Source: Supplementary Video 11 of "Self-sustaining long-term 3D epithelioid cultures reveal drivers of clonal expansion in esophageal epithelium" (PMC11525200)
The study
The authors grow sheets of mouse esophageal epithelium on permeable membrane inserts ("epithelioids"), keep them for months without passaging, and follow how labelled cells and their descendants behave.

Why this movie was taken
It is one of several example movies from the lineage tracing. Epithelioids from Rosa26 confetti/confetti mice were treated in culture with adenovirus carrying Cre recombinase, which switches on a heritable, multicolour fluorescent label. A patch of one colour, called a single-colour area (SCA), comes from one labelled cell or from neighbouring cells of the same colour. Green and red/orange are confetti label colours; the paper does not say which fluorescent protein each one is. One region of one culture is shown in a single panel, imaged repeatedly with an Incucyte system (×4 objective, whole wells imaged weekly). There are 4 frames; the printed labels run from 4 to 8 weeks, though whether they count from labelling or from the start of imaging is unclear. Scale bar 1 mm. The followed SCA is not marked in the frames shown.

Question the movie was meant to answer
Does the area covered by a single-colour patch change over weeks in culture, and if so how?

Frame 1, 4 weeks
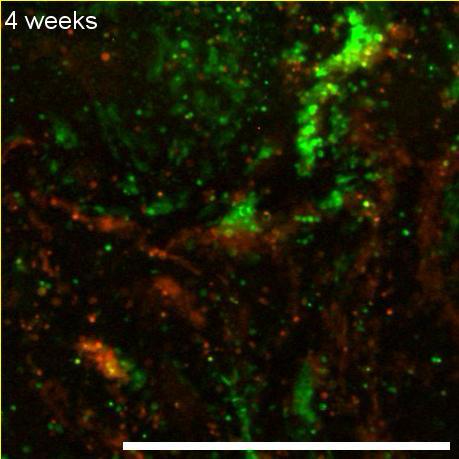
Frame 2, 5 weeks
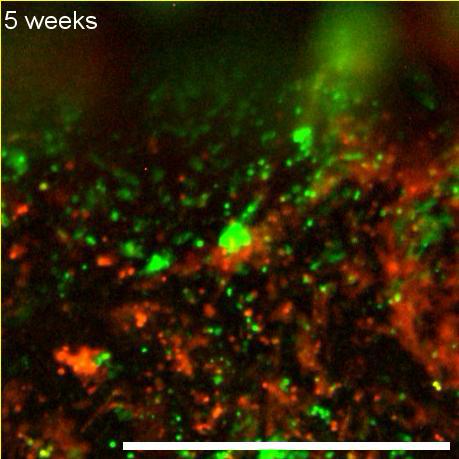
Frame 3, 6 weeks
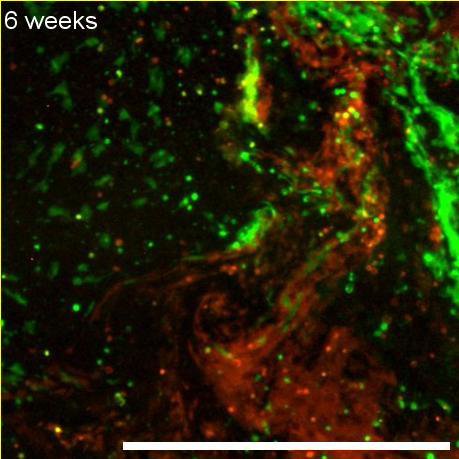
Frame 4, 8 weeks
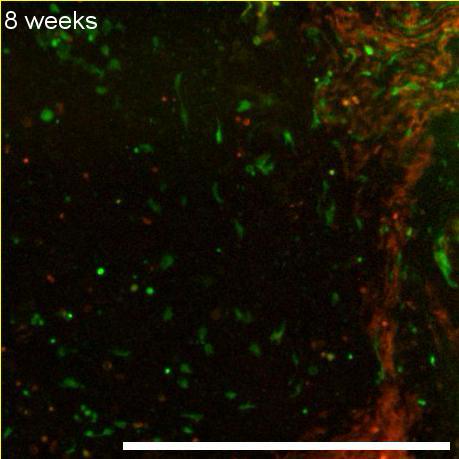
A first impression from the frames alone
A domain without displayed label takes over most of the field, advancing about half a millimetre in two weeks. Seen: at 5 weeks the left and lower field hold many patches of both labels. At 6 weeks the left is mostly dark, and by 8 weeks the dark area reaches a narrow strip, its edge in the lower field about 0.5 mm farther right. Labelled tissue at its border is stretched or strand-like. Inference: neutral replacement of one lineage by another should leave a patchwork with ragged borders, whereas a broad domain with a coherent edge and distorted neighbours fits a population that grows and pushes. It could be unlabelled, carry an undisplayed confetti protein, or have silenced its label. These possibilities mean different biology: one fit clone, a merged unlabelled majority, or loss of reporter with no change in lineage. A field shift or loss of upper layers could mimic the advance.

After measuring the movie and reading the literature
Dark areas advance while coloured patches narrow
In a long-lived sheet of mouse esophagus cells, an area showing no colour label spread by up to about half a millimetre in two weeks while most of the coloured band beside it narrowed, and a similar advance was measured in one of five other movies from the study; the cause was not tested.

This is a stratified epithelial sheet in which some cells carry a green or red heritable label and others show none. The first reader saw unlabelled tissue take over and suggested that it grows and pushes. The tests that would settle this, namely registration on well marks, a channel showing cells in the dark area, and sequencing of dark tissue, could not be run here.

What is seen is narrower than the claim. Between 6 and 8 weeks the locally unlabelled area goes from 36% to 76% of the field. The red band narrows in 8 of 10 row blocks and widens in the top 2; its left edge moves more than half a millimetre only in the 3 lowest blocks. Its right edge also drifts right everywhere, by 0.05-0.23 mm, and weak correlation peaks allow a field shift of similar size. A rigid shift cannot turn a 0.54 mm band into a 0.08 mm strip, but it may account for part of the advance, leaving perhaps 0.2-0.45 mm. The change from 5 to 6 weeks is not confirmed: the 5-week frame is brighter and defocused, and the lower left is about as dark at 4 weeks as at 6.

Of five other movies, one gives a measured repeat. In Video 9 a dark edge advances 0.4-1.0 mm in five weeks. Videos 6 and 7 look similar by eye. Videos 8 and 10 do not show it clearly, and in Video 8 a green patch is the expander.

Neutral replacement between neighbours on a static lattice moves a border at most 43 um in two weeks, so growth, flow or both must act. I give 50% to locally growing unlabelled tissue and 22% to flow of a neutral sheet, which swirls and strands support. Against any general advantage, the paper's EYFP-negative and EYFP-positive cells kept constant proportions for two months, and labelled coverage held near one half in Videos 7 and 8. A single fit clone is only a possibility.

The paper prints these frames as a decaying coloured patch, and its text and model follow coloured patches only, concluding neutral drift. The nearest opened work is Notch1 mutant expansion in mouse esophagus, where neighbours stratify at the clone edge. What remains new is modest: dark domains were not followed, and at two measured borders they advanced as coloured tissue receded.

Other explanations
1. Collective flow or contraction of a neutral sheet (about 22% as main cause; likely contributor). For: strands and swirls, spirals in Video 6, all right edges move right and the upper band widens. Against: dark area in Video 9 keeps enlarging over 5 weeks. 
2. Field shift as main cause (about 13%; a partial contribution is likely). For: correlation peaks allow about 0.23 mm up and 0.06-0.29 mm right. Against: in the two blocks at rows 330-410 the left edge moves 0.52-0.56 mm, the right 0.05-0.13 mm; a rigid shift does not narrow a band, unless week 8 shows a different band. 
3. Loss of labelled upper layers, focus or display (about 9% for weeks 6-8; main cause of the week 5-6 change). For: frame 2 bright and blurred. Against: the strip at week 8 is in focus. 
4. Reporter silencing (about 4%). Against: large labelled patches stay bright to 20-24 weeks in Videos 6-8. Not directly tested. 
5. Bare membrane (about 2%). Against: labelled objects within it, wound closure in these cultures. Not directly tested.

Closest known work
Nearest opened: PMC9925379 (passages). Notch1 mutant clones in mouse esophagus expand while wild-type neighbours stratify at the clone edge, until they meet equally fit clones. Same: one population takes territory at its border. Differs: in vivo, known genotype, neighbours lost by differentiation. Left as new: only the description and measurement of unlabelled domains advancing and coloured bands narrowing in these cultures, at two measured borders. 
PMC11525200 (source, opened): pictures the dark domains, follows coloured patches, reports neutral drift. 
Abstracts only, not opened: PMC8510697 (crowding responses of p53 and Notch clones), PMC11525199 (Pik3ca clones), PMC9964186 (model where mechanical differences alone let one epithelium invade another).

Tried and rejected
First cross-correlation failed on a library option, redone by FFT; it gives small offsets for 4-5 weeks, the two channels disagree for 4-6 weeks, and week 8 is weak. Background strip at the top recurs at weeks 4, 5 and 8 but not 6, so it is not a reliable anchor. Connected-component area in Video 9 was unstable (e.g. 341,869 then 177,886 px) and dropped; replaced by edge position and a fixed box, where seam-row detection failed at weeks 14, 15 and 17. Labelled coverage fell in Video 6 (0.58 at week 4 to 0.25 at week 20, then 0.32 at week 24) but stayed near 0.5 in Videos 7 and 8; display differs and fields were chosen, so no claim against Fig. 5k. Searches on culture takeover and silencing found nothing closer.

